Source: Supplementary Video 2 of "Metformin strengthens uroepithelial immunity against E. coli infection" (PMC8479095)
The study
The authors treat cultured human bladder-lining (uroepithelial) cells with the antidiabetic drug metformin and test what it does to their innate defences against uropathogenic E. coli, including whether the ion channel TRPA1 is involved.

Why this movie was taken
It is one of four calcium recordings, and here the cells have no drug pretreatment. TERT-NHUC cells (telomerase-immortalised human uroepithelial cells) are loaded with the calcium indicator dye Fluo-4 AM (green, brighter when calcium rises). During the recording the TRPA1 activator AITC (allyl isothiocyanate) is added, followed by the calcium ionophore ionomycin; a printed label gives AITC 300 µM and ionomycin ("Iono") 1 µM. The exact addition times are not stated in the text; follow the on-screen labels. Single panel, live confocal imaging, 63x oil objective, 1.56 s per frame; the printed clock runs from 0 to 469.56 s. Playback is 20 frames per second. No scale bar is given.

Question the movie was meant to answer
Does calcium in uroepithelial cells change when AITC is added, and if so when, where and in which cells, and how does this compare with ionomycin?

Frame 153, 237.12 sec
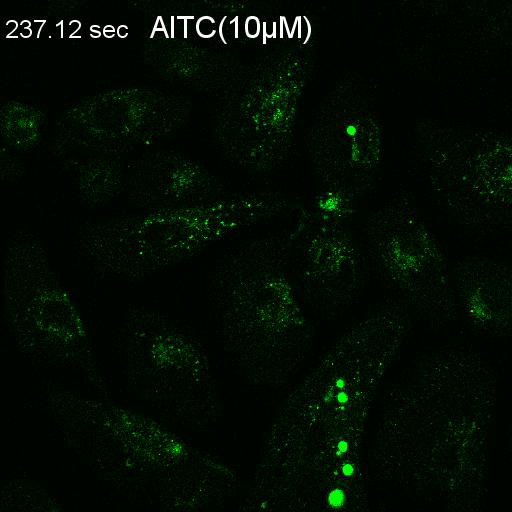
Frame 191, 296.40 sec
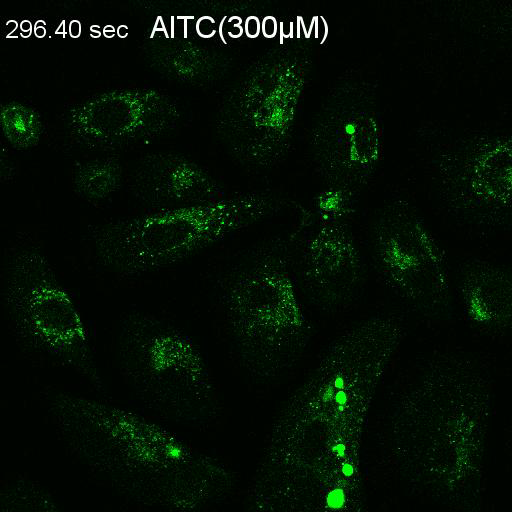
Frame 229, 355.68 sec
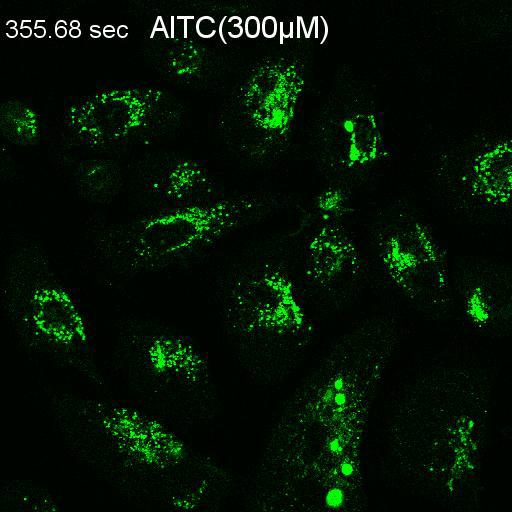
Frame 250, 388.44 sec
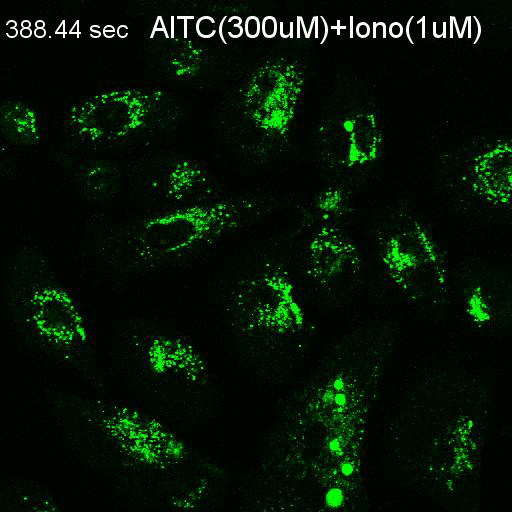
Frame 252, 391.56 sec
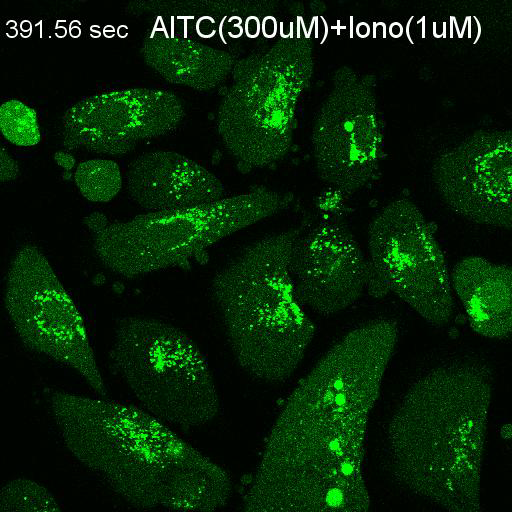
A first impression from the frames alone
Under 300 µM AITC the organelle signal climbs and holds while the cytosolic signal falls. Seen: the small diffuse rise peaks near 296-303 s and mostly lapses, while perinuclear grains reach about three times their earlier brightness and hold to 388 s. A focus shift or extra light would move both together. Inference: the cells may load calcium into dye-holding organelles, calcium may move through TRPA1 on an organelle membrane, or AITC may change organelle pH or dye chemistry. According to the notes, TRPA1 inhibitor and metformin recordings lack the surge. A bulk-cytosol readout would miss most of this response, and a whole-cell average would misread it as cytosolic.

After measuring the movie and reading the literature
AITC brightens organelles far more than cytosol
In one recording of bladder-lining cells, a strong dose of the TRPA1 activator AITC made grain-like structures around the nucleus brighten lastingly, about 3- to 4-fold, in 13 of 14 cells, while the rest of the cell brightened by about half and then usually lost about half of that gain.

Adding 300 uM AITC to untreated urothelial cells starts two responses together, which then part. Dim and bright parts of cells leave baseline at frame 178. Perinuclear grains climb to a median 3.65 times their earlier brightness, 2.68-fold or more in 13 of 14 cells, and hold until ionomycin. The cytosol rises about 50%, peaks near frame 192, and then falls in 13 of 15 cells by a grain-distant mask and 14 of 14 by a low-quartile measure, keeping about half of its rise. It never returns to its pre-dose level. Nuclear falls depend on ROI choice. The first reader's observation stands with these limits.

A shared gain change does not explain this: the compartments diverge, saturation is rare and the brightest earlier bodies barely rise.

None of the decisive tests can be run here: no marker, pH control, calcium-free bath, uniporter block or replicate. The cause is therefore inference. I favour mitochondria filling from a raised cytosol, at about 45%. Grain slope follows cytosolic excess in 13 of 15 cells, and AITC is known to give lasting, TRPA1- and Ru360-sensitive mitochondrial calcium in colorectal carcinoma cells (PMC10314907). Several results cut against me: slope and cytosol peaks agree within 5 frames in only 8 of 15 cells; filling nearly stops while half of the cytosolic excess remains; and grain and cytosol amplitudes do not correlate across cells. Lysosomes in these cells can be perinuclear too (Fig 1G), and the authors place TRPA1 there. Lysosomal calcium or pH change remains the main rival, at about 25%.

The surge is absent in 3 of 3 control movies, but two of them still show a cytosolic rise to AITC: x1.49 with A96 and x1.18 with metformin, against grain ratios of 1.28 and 1.00. 'Prevented influx' does not literally describe them. In the untreated movie the brightest-changing 20% of pixels carry 87% of the net rise, so a whole-cell average would mostly report grains. Loading differed between dishes; 9 of 9 contrast-matched control cells did not surge, which weakens but does not remove that objection.

The paper reports the overall rise as an averaged trace; the Fig S2 image could not be viewed. The compartment split was not found in the passages read. This is a real feature in one dish, and a new cell-type case of a known kind.

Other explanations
1) Lysosomal calcium or pH change, possibly via lysosomal TRPA1: about 25%. For: authors place TRPA1 in lysosomes, not mitochondria; control lysosomes form perinuclear granules in Fig 1G; A96 suppresses the surge but not the cytosolic rise; grain and cytosol amplitudes are uncorrelated; alkalinisation would brighten Fluo-4 (established knowledge). Against: channel opening should release lysosomal calcium; isolated bright puncta rise least, though their identity is unknown.
2) ER, Golgi or other dye-holding compartment: about 10%. No marker.
3) AITC chemistry on dye or thiols without TRPA1: about 10%. For: electrophile; at 10 uM grains rise only 21.1 to 24.9. Against: same AITC dose gives little surge in Movies 3 and 4.
4) Controls held less trapped dye: this would undo the drug comparison, not the observation; open. For: main cells had weaker ionomycin cytosol (47.8 vs 182-219) and median contrast 10.1 vs 3.3 and 4.8. Against: 9 of 9 AITC-control cells with contrast 4.8 or more rise 0.96-1.44, while 13 of 13 main cells with contrast 4.7-14.0 rise 2.68-4.97. Contrast does not measure absolute dye load.
5) Focus, light or display artefact: about 5%. Against: drug-timed onset, opposite trends in grains and cytosol, blobs not rising. 
Remaining about 5%: unlisted causes.

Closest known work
PMC10314907 (opened at passages), nearest: AITC 30 uM gives lasting mitochondrial calcium elevation (Rhod-2) in metastatic colorectal carcinoma cells, abolished by HC-030031, TRPA1 siRNA or Ru360. Same: AITC, sustained organelle-level signal, loss with TRPA1 block. Differs: tumour cells, mitochondria-directed dye, pharmacology, 30 uM. Left as new here: urothelial cells, and the grain/cytosol divergence in one recording; mechanism is not new and not shown.
PMC7698191 (opened at passages): platinum drugs in TRPA1-positive neurons, cytosol up and mitochondrial calcium down; opposite split.
PMC8479095 (source, opened): cites TRPA1 activity in lysosomes of DRG neurons; that primary paper was not found in searches and not read.
PMC12840384 (abstract only; a check found no match): rapid AITC calcium response in keratinocytes.
Fluo-4 AM trapping in organelles: established knowledge, no paper opened.

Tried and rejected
Fixed late grain mask: selection-biased (about 5x), replaced. Cytosol below its starting level: rejected. Fall in every cell: 14/14 by one measure, 13/15 by another. Uniform nuclear fall: not secure. Late grains as simply brightened old puncta: 45% within 3 px of one, 25% by chance, so only partly. Grain arrest: lag correlation ratio 0.91 to 0.96, confounded by signal-to-noise. Larger cytosolic rise gives larger grain rise: not found, rho -0.15. Perinuclear shape as proof of mitochondria: withdrawn after Fig 1G. Controls without any AITC response: rejected. My earlier draft called nuclei mostly flat or rising against the pre-dose level; against their peak, 5 of 6 small ROIs fall.

